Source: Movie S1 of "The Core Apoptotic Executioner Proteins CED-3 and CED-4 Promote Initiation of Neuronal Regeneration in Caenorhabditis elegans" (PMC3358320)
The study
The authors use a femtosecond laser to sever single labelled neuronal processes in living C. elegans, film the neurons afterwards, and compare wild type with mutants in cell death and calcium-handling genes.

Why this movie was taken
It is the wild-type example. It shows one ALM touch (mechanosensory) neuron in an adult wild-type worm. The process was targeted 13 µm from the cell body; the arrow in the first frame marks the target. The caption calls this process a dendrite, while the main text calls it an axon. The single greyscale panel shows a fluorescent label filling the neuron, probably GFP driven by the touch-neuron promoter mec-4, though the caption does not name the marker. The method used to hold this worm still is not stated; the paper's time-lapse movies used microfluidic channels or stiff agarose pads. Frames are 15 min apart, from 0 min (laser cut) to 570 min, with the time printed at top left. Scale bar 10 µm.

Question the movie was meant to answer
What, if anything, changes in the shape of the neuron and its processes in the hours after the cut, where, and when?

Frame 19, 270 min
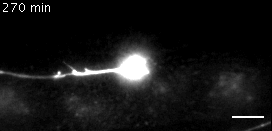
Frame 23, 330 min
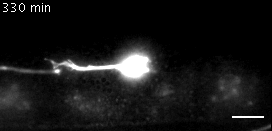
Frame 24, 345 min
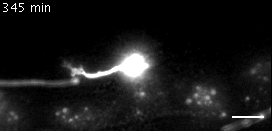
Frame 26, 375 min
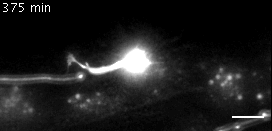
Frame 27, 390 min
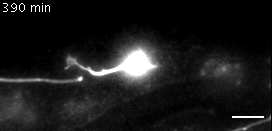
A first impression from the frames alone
Lasting regrowth starts in the interval when the tissue stretches and the link to the severed end is lost. Seen: the distance from cell body to severed end, by eye, falls from about 24 to 20 µm over 285-315 min. The stump tip then overlies or touches the distal bead. The distance jumps to about 24 µm at 330 min and drops to about 18 µm at 345 min. The two-hour link is lost in the stretching interval, when the stump also gains its first lasting outgrowth. Inference: body-wall stretch may have broken an adhesive contact and pulled the attached tip out (towed growth), or tension may have triggered growth. Towing alone is not enough, because the fork ends about 4 µm beyond the severed end. The notes treat tissue movement mainly as a measurement correction.

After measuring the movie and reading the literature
Nerve regrowth may predate the worm's body stretch
In one filmed worm, the first lasting regrowth of a cut nerve appears past the cut end just as the shortened body springs back to its earlier length, but the process had already thickened while the body was shortening and still seemed to touch the severed end afterwards; whether the movement caused anything is untested.

One touch neuron was cut and filmed for 9.5 h. The reader saw lasting regrowth begin in the interval when the tissue stretched and the thread to the severed end was lost. This is one event in one worm; cause is untested.

The movement is real. Soma to severed end went from 23.6 µm (285 min) to 20.9 (315), 24.1 (330) and 18.7 (345), and intestinal granules and a bump on the stump followed, with strains differing somewhat. But 330 min only returns to the length held in all seven frames from 195 to 285 min. It is release from shortening, not new stretch.

The advance is real as seen. Relative to the severed end the tip went from 0.95 to 1.18 and stayed there or beyond in all 17 later frames; uniform stretch explains about 3.3 of the 8.5 µm. Pure towing fails.

The onset is less certain than the finding says. After halo subtraction the thread is clearly brighter at 300 and 315 min (697, 948) than in all seven earlier frames (216-456), beyond what shortening gives. So something was probably growing along the thread before the re-extension. It is not clear that growth preceded the shortening: 270 and 285 min do not exceed the earlier range on mean brightness. A faint process passes the severed end at 285 min in one frame, possibly from the distal end.

Link loss in that interval is not confirmed. The straight thread goes, but a prong meets the bead in both next frames. Connecting brightness falls through 133, 115 and 100 to 64 at 375 min, when separation is clear and the tissue is short.

Over 38 intervals strain and corrected advance are uncorrelated; all four 5-7% extensions came with retraction, and one 4.3 µm transient advance had no strain. Against me, the two largest extensions hold the first and third largest advances (p about 0.003, chosen after the fact).

The event repeats in 0 of 2 other movies; no thread exists there, so link loss is untestable. In S2 sprouts appear by 30 min with little length change.

The paper calls the movie typical and I found nothing on strain in its text or in Figs 1-3, 6, S1, S3, S5. The nearest paper opened, on swimming and regrowth, works through AMPK.

Verdict: ordinary regrowth displaced and revealed by body motion, about 55%. Breakage by stretch is not supported; a role for movement is possible but unshown.

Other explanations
1. Movement helped the advance (re-extension pulled an attached tip or eased growth; or shortening pressed stump and bead together), about 20%. For: the two largest extensions (+16.5% and +11.3%) hold the first and third largest corrected advances (4.9 and 3.8 µm; p about 0.003 for their mean, about 0.02 for the top three, 0.25 for the top six); thickening starts with shortening. Against: statistic chosen after seeing the data, two events, no dose relation, length only returned to baseline, the tip lies beyond the bead.
2. Visibility: rolling or refocusing revealed a branch hidden over the bead, about 20%. For: tip and bead inseparable at 300-315 min; a faint process passes the bead at 285 min; distal fragment out of focus at 345-375 min. Against: 330 min looks sharp.
3. Stretch broke the link, under 5%. Contact is still in view in 2 of 2 frames afterwards and separation is clear only with the tissue short.
4. Shared cause such as a change in the worm's state: not testable here.

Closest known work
Nearest opened: PMC8211466 (passages). A 90 min swim after PLM axotomy raised stump filopodia at 6 h (median 1 to 2) and 24 h regrowth; levamisole paralysis blocked the functional benefit; metformin in paralysed worms restored it. Same: movement and touch-neuron regrowth. Differs: AMPK route, populations, no strain event or link. Left as new: one body-length change timed against one regrowth step.
PMC3358320 (opened): same movie, no motion coupling.
PMC5298879 (passages): touch axons deform with body bending, ALM near the neutral axis; not regrowth.
PMC6952388 (passages): epidermal attachment protects touch axons from movement strain, and paralysis prevents the breakage; uncut axons.
PMC4532915 (passages): review of towed and tension-driven axon growth; sustained tension, mostly culture.
No search hit reported one stretch event timed to regrowth onset.

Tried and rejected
Against my own reading: halo subtraction removed the claim of clear thickening before shortening; at 195 min the mean (447) equals that at 285 min (456), and link/distal brightness was 1.64 then, versus 1.57 at 285 and 2.90 at 315. The top-two-extension test favours the rival (p about 0.003). Bump, intestine and bead strains differ (9-18%).
Rejected: zoom; distal-end-only sliding; purely passive towing (4.9 µm remains); general strain-growth coupling.
Failed: tissue templates at 405-420 min (scores 0.14, 0.37), so late strain, including 495-510 min, rests on the bead alone; S2 auto-trace in frames 4-6 and 11-12. Not possible: resolving overlap at 300-315 min in one 2D panel.

